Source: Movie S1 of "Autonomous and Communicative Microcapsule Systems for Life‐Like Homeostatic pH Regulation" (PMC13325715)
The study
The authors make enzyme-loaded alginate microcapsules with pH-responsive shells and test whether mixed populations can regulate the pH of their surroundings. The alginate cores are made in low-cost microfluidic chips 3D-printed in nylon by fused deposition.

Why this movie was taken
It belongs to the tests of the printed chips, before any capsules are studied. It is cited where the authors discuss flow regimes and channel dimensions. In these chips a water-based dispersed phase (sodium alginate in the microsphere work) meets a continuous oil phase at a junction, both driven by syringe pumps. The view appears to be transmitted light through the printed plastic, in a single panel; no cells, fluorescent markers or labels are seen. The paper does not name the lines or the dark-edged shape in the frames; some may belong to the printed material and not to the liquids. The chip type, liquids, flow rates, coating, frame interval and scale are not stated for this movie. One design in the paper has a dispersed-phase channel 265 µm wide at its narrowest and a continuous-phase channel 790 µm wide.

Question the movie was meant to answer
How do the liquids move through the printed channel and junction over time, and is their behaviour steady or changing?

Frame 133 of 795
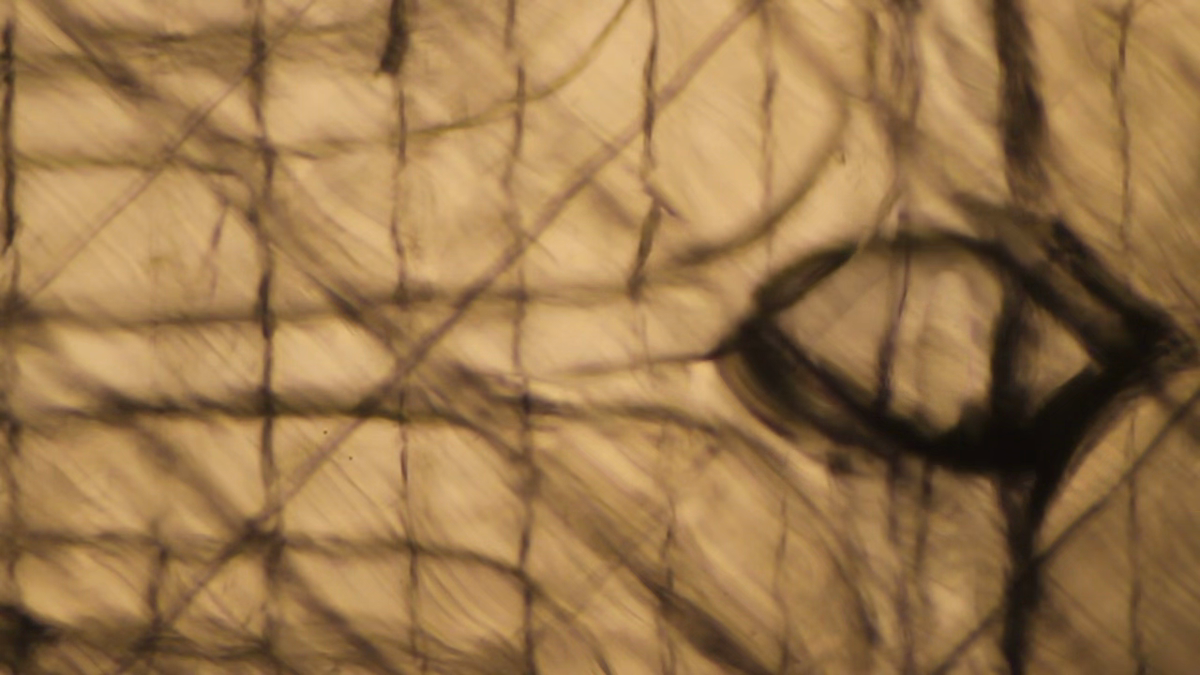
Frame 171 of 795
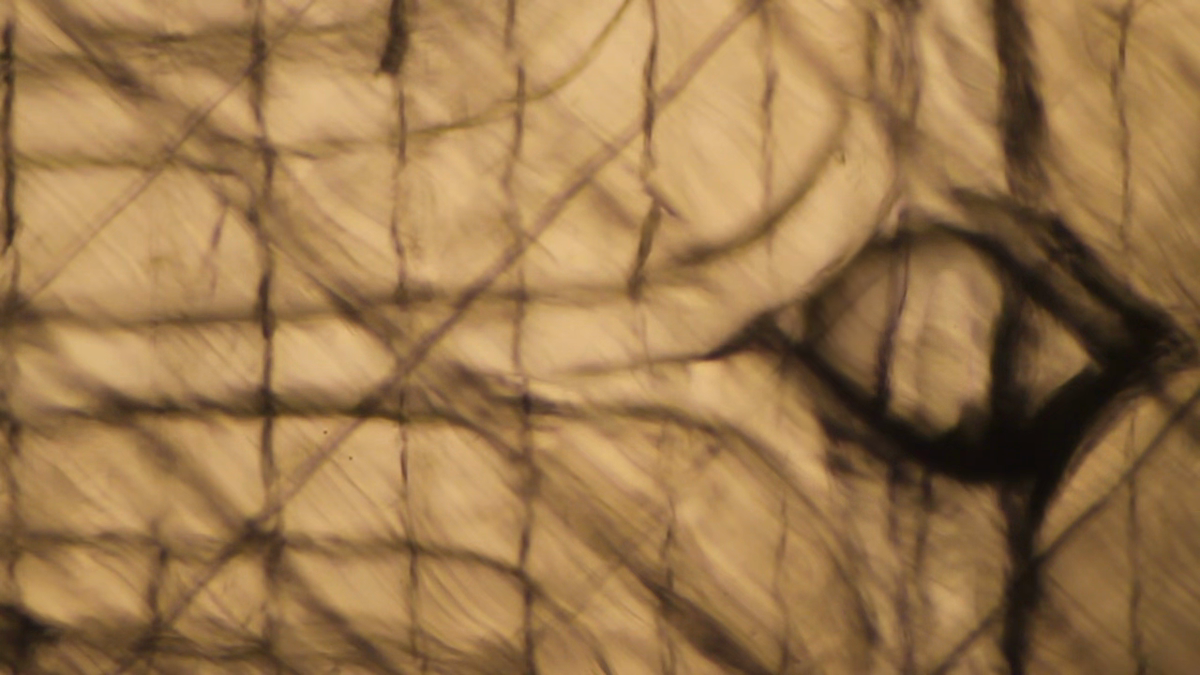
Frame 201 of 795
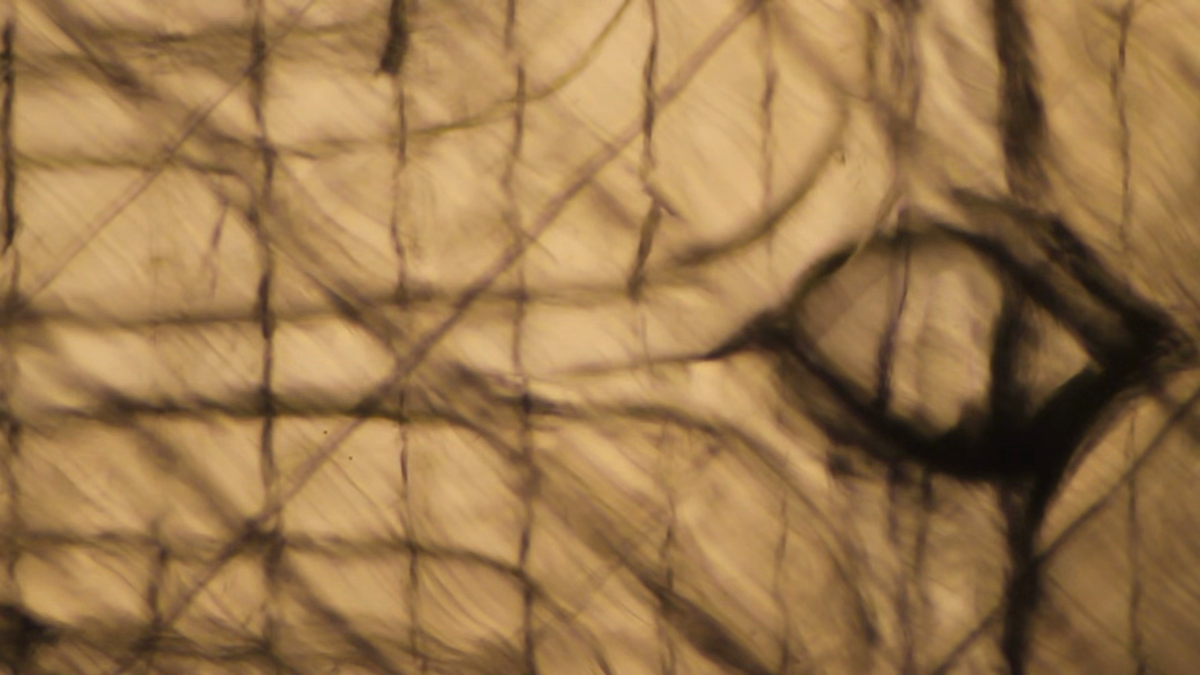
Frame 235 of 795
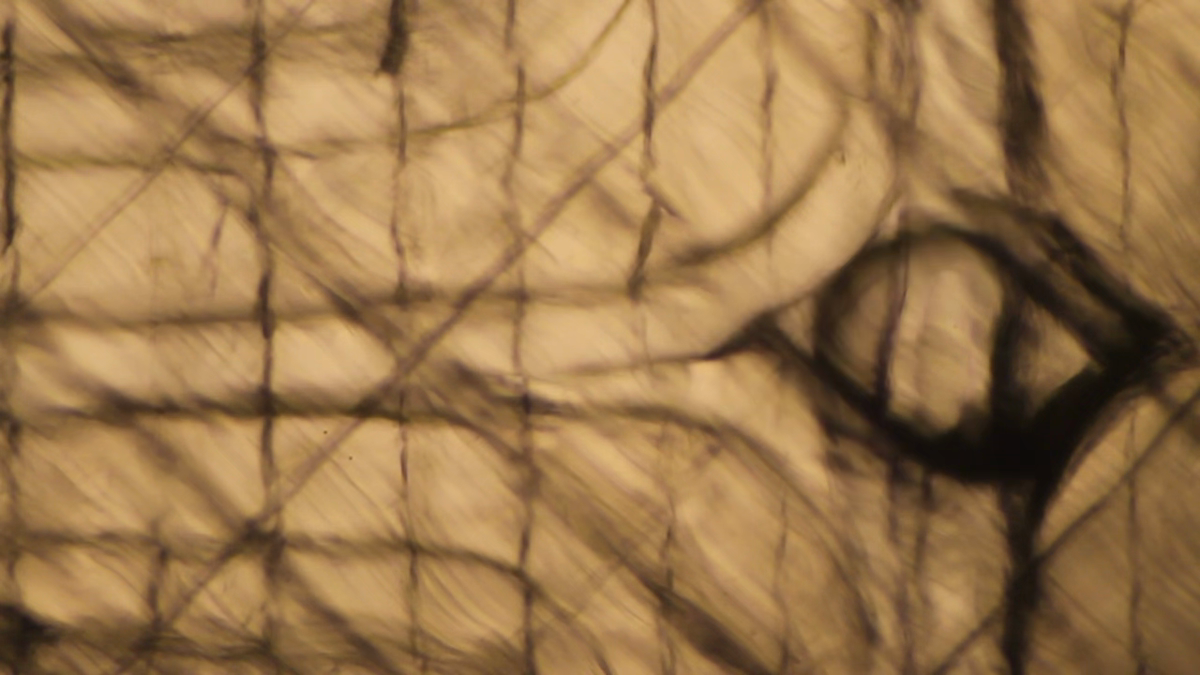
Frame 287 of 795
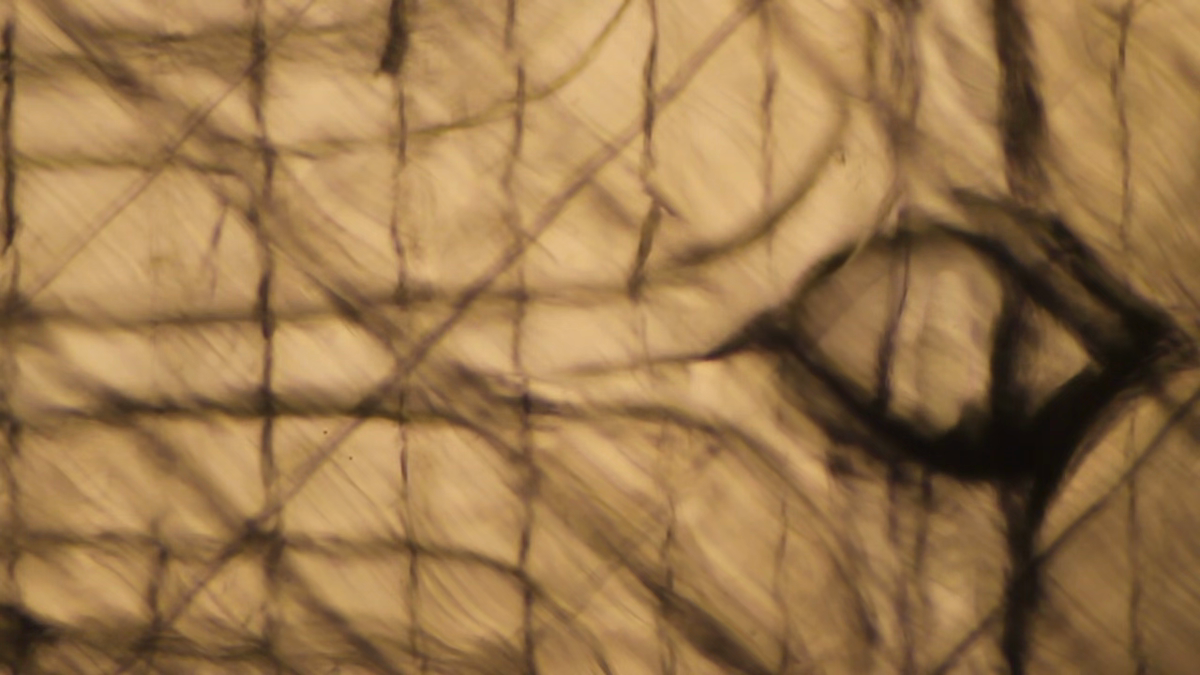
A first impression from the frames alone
Release may be a step- or edge-driven capillary instability as well as, or instead of, oil squeezing. Seen: the liquid overruns the flanks upstream of the point, the flank edges stay visible through the lobe, growth is slow and then abrupt, and after the break the front withdraws far inside the inlet with a pale pocket ahead. Established knowledge: in step emulsification, liquid leaving a shallow confined passage for a taller space can drain itself into a drop because its capillary pressure falls there, with similar slow filling and rapid release. Inference: strand-by-strand printing could leave a shallow inlet or a gap above its walls, giving an accidental step. The notes favour oil squeezing and have not tested this alternative. If correct, drop size would be set mainly by printed height and depend little on oil flow, which would matter for uniform capsule cores.

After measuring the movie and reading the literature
Drop release here probably needs oil flow
In all nine releases filmed, watery liquid fills slowly past a fixed printed edge and snaps off suddenly, but the authors' plots show that drop size and drop formation depend on oil flow, so a hidden height step acting alone is unlikely; the cause was not tested in this movie.

The first reader suggested that drops in this printed junction may be released by an accidental step in channel height, with surface tension and not oil flow setting their size. The two tests this needs, depth at the mouth and an oil-flow sweep in this junction, cannot be run on these files. What follows separates what is seen from what is inferred.

Seen, in 9 of 9 releases at one junction: they occur about 87 frames apart, varying by 2.7%. The lobe first closes a pale pocket behind the dark point, then spreads outside both V-shaped flanks while their lines stay visible. The tip creeps at just under 1 pixel per frame, then leaves at nearly 100. One phrase is too strong: after the break the front sits about 60 pixels behind the point, in a lobe roughly 280 long, and does not withdraw far into the inlet. Movie S3, 1 of 5 others, shows the same junction (r = 0.988) and the same sequence about twice as often in file frames. It is a repeat at the same site, not a flow test.

Also seen in 9 of 9: the lobe's shoulders, facing the oil, move inward some 40 frames before release. The liquid leaves through a band much narrower than the lobe. Both fit a lobe that obstructs an outlet and is squeezed by oil. Neither is decisive: falling capillary pressure could also thin the shoulders, and depth is invisible.

The stronger evidence is in the source paper. In 3 of 3 series, a four-fold rise in oil flow cuts drop volume 2.0 to 2.9 times. At the lowest oil flow no dripping is recorded at any alginate flow. The reader named strong dependence on oil flow as refuting the idea. 

Some results go the other way. The Qd 5 series flattens at high oil flow, and the three series do not share one curve. The last stage before release shortens less than filling in S3. S1's conditions are not stated, and its match to the plotted chip rests on the look of a mirrored inset. These keep a contributing edge or height change possible.

Slow filling and fast snap-off are not specific to steps: squeezing at a restricted cross-junction shows slow necking then collapse (PMC10971894), and edge devices reach a similar look by another route (PMC6534564).

I commit to ordinary oil-driven flow-focusing break-up (about 70%), with a contributing printed edge or height change about 25% and a step alone about 4%. Only the printed-edge detail is left as new, and its effect is untested.

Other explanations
A. Mixed: oil-driven break-up with a real contribution from edge pinning or a height change. About 25%. For: flank lines visible through the overhanging liquid; similar lobe shape near release in S3; flattening at Qd 5; less-shortened late stage in S3. Against: a fixed release position is also expected when a lobe blocks a fixed outlet; depth untested. 
B. Step emulsification alone, size set by height. About 4%. For: slow fill, rapid release, front retreat, 9 of 9. Against: 2.0-2.9-fold volume dependence on oil flow in 3 of 3 series, and no dripping at the lowest oil flow. Simulated squeezing also gives slow necking then fast collapse (PMC10971894), so the kinetics do not discriminate. 
C. Pump pulsation setting the rhythm. About 1%; no pump data, untested. 
D. Imaging artefact (drift, splice). Excluded for S1 by checks.

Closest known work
Nearest: PMC10971894 (opened, passages): squeezing in a cross-junction with a restriction. Same: thread occupies the restriction, pressure builds, neck thins slowly then collapses, with a collapse trend independent of flow ratio. Differs: commercial chip, no printed flanks; no pocket in the passages read. What is left as new is only the printed-edge detail (overrun and pocket) at one junction. 
PMC6555794 (opened): filling then squeezing with corner leakage in T-junctions; interface curvature and oil flow act together at low Ca; different geometry. 
PMC6534564 (opened): spontaneous edge-based emulsification; expansion over an edge lowers Laplace pressure, outer liquid flows in, the neck collapses without shear. Similar look; needs a shallow plateau, not shown here. 
PMC10055132 (abstract only): step nozzles 16 um deep into a 91 um channel, robust to flow fluctuations, unlike the flow-sensitive sizes here.

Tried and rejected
S3 against S1 as a flow-rate test: periods differ about 2-fold (39-46 against 87 frames), but flow and frame rates are not given. S3's local periods wander and the last windows have weak peaks (power ratio 2.4-2.9; one gives 58.8), so they are not relied on. S3's fraction with tip below 690 (0.20) looks contaminated by baseline changes and was not used. First S3 period estimate (wrong region) and first registrations failed and were replaced by a check. Estimating channel depth from S6 plugs rounding into drops was dropped: location and scale unknown. Two of six outlet-band widths in a check are threshold artefacts.

